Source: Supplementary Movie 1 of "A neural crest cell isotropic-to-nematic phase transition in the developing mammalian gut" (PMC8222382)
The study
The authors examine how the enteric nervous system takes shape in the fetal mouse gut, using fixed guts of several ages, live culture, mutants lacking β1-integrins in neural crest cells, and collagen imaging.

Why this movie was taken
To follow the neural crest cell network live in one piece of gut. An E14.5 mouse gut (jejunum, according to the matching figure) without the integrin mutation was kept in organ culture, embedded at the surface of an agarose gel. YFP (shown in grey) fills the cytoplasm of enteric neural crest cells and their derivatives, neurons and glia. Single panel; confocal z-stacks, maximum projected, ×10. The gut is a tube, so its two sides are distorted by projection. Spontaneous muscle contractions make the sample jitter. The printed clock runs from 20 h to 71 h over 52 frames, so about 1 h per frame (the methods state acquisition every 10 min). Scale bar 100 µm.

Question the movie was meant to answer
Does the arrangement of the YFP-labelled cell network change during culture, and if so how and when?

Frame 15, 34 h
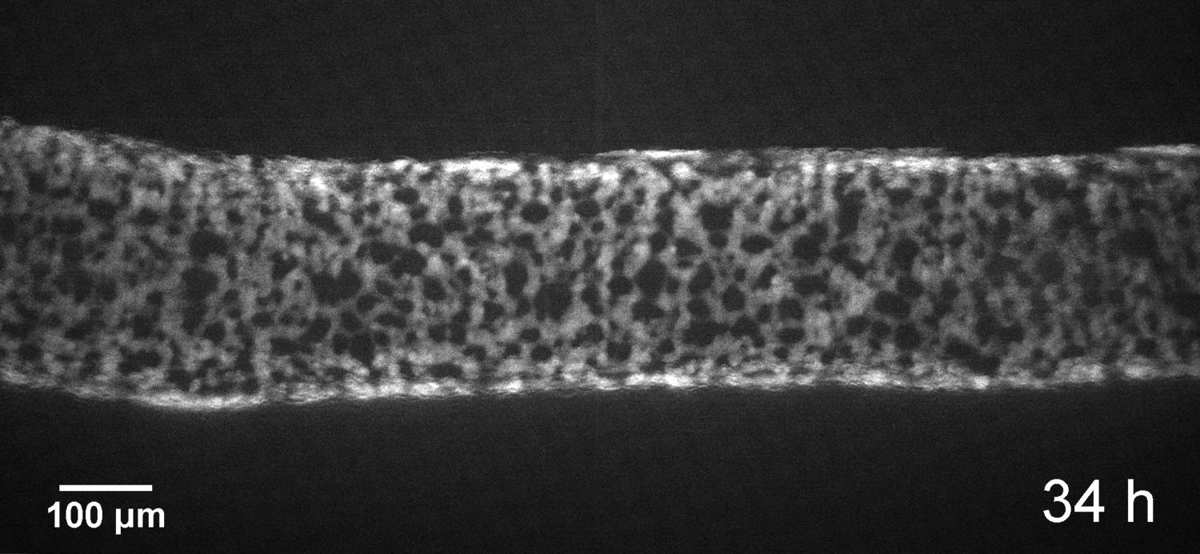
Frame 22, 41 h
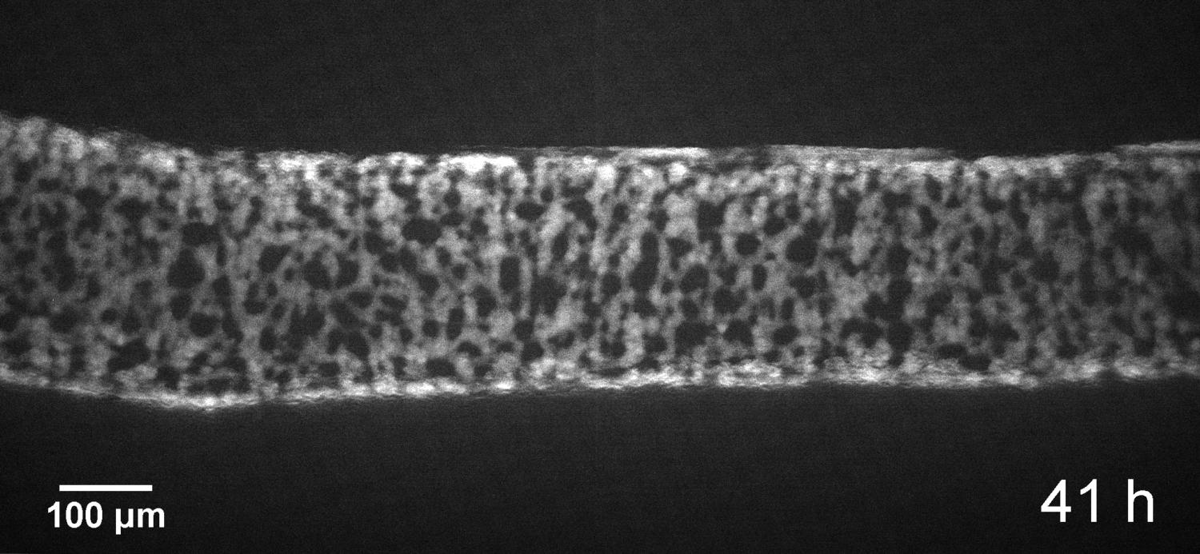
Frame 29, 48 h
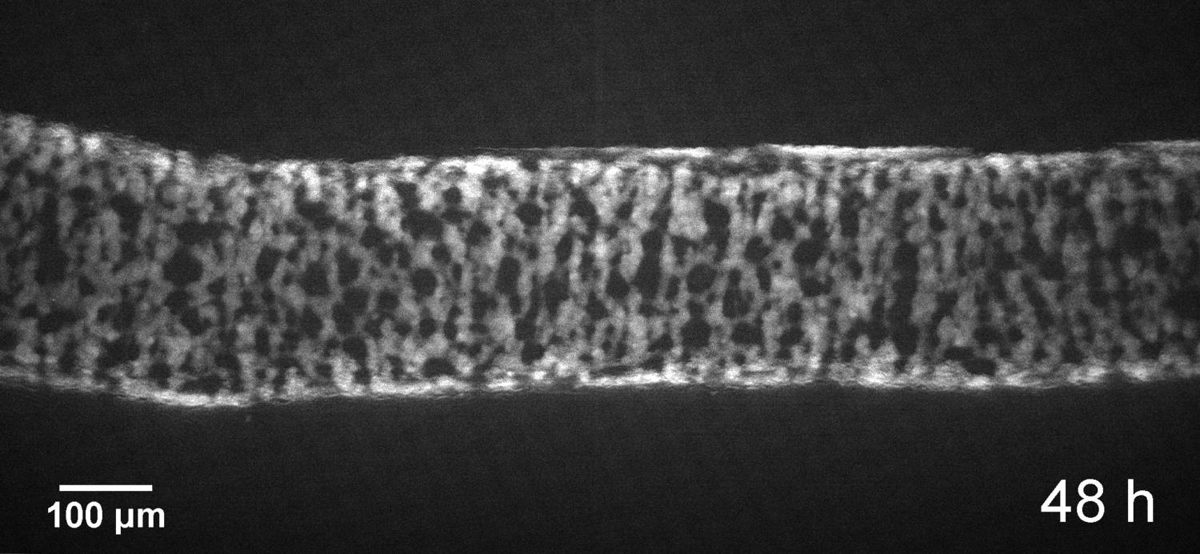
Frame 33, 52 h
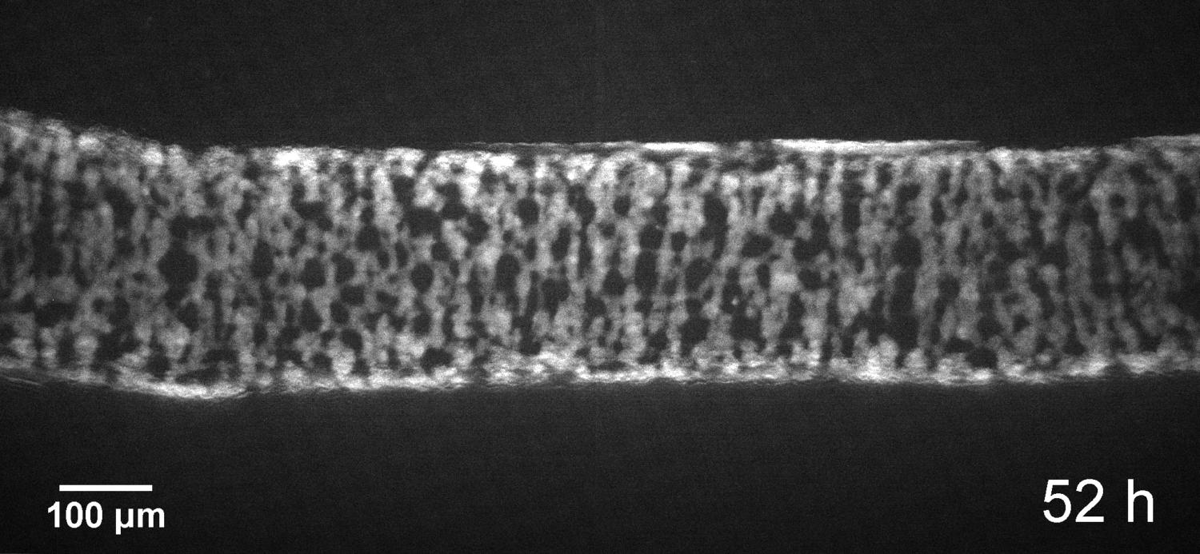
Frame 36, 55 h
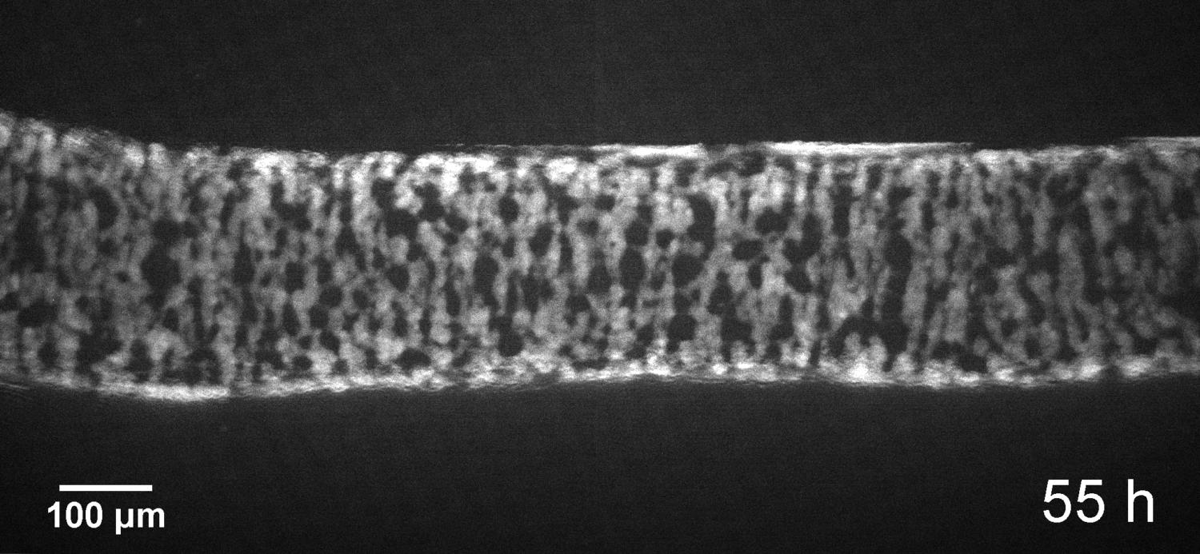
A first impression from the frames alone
Gaps change shape before the network changes topology. Seen: gaps lengthen around the gut from about 34-41 h while their number hardly changes; most end-to-end joining follows at about 43-57 h. Inference: crest cells may first stretch or slide along a circumferential cue with their links intact, and then lose the lengthwise links, which suggests two separable steps (polarity or traction, then selective loss of adhesion). The order would discriminate between guidance models and simple bridge retraction.

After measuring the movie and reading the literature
Gut nerve network gaps elongate while links weaken
In one cultured mouse gut, the holes in the nerve-cell network turn from lengthwise to circumferential while their number stays nearly constant and falls later, but the lengthwise cell links are already dimming while the holes change shape, so the movie does not support two separate steps.

What cannot be tested comes first: this is one gut, a maximum projection, with no single-cell tracking and no perturbation. Cause is therefore untested.

The enteric crest cells of this E14.5 jejunum form a thick perforated sheet. The first reader proposed that its gaps change shape before they join. The visible order is partly there. Median gap shape goes from lengthwise (-0.15 log units, 24-33 h) to circumferential (+0.12 at 38-45 h, about +0.5 by 66-71 h), while gap number changes by only -5 to +7 % up to 45 h and ends 20-31 % lower. Half-change comes at 44-46 h for shape and about 52 h for number, but the delay's 90 % interval includes zero at five of five thresholds.

Two details need correcting. Change is continuous from about 28 h, and up to 45 h gaps narrow along the gut as well as lengthen around it, at constant mesh scale. And steady number is not steady topology: joinings and splittings nearly balance.

The inference that links stay intact at first is not supported. Following the same lengthwise links for 8 h from 29-33 h, when the count was still flat, 388 measurements dropped by 0.12 on average (interval 0.07-0.16) and 62 % fell; 503 links between side-by-side gaps did not change (-0.01). Lengthwise links were lower in 9 of 10 blocks, and in 10 of 10 from 34-37 h. Across the population, link brightness fell from 0.07 to -0.12 by 42-45 h, against 0.03 when early frames were simply stretched. Wall strain was only 3-4 %. Against this reading, 38 % of links did not dim, block averages of the population fell in only 6 of 10 blocks, and the strict-threshold count lag nearly excludes zero. Whether dimming leads elongation depends on the measure, so I claim only that they overlap.

The best reading is one gradual remodelling, with the later fall in number reflecting thinned links finally parting (0.75). That brightness stands for cell content, and that cells move from links into clusters, is inference. Late gap loss itself is real: same-spectrum surrogates do not show it.

The source paper, the nearest known work, already states that clusters elongate 'while' longitudinal connections break down and plots orientation from this movie. Its other figures and supplementary information hold no further time-lapse data. A related chick and mouse study reports fixed ganglion number with lengthwise expansion. What remains new is only the counting and timing in one explant.

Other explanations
(a) Two separable steps, links intact and then lost (first reader). For: flat then falling count. Against: links dim during the flat period by more than stretch gives. A weaker form, with gradual dimming and a distinct late rupture, is not excluded. 0.15. (b) Passive wall deformation or contraction jitter. For: the gut contracts. Against: strain +3 %/+4 % versus about 0.3 log units of shape change. Below 0.03. (c) The order is only a threshold effect. For: 5 of 5 delays include zero; at the loose threshold net end-to-end joining starts near 30 h, at the strict one near 48 h. Against: count is flat then falls at 5 of 5 thresholds, and same-spectrum surrogates lose no gaps, so late gap loss is real. It is compatible with the best explanation and probably contributes to the delay. (d) Out-of-plane cells bridging gaps that had already merged. Cannot be tested: the movie is a maximum projection with no depth.

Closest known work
PMC8222382 (source; opened by passages and figures): nearest. Same movie, elongation and breakdown of lengthwise connections described together, orientation plotted. Left as new: only the gap counts, the link measurements and their relative timing, in one explant. PMC8206791 (opened by passages): same group; in chick, ganglion number is inferred fixed and the lattice expands anisotropically with gap aspect ratio measured; similar in shape change at constant number, but lengthwise, growth- and contraction-driven and from fixed samples. PMC4448751 (opened, one passage returned, on aggregates): differential adhesion and ganglion size in avian cells; no gap timing. PMC5131347 (search abstract only): EDN3 and β1-integrin adhesion; no gap dynamics.

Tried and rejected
Wall strain as the cause: too small. Same-spectrum surrogates: they reproduce neither the count fall nor the full elongation. Hourly merge/split tracking: too frequent and threshold-sensitive to date link loss, and the hourly shape change of single gaps is mostly within error. Stabilised crops by eye: too few links to count. A lead of link weakening over elongation: dropped, because it depends on the measure.

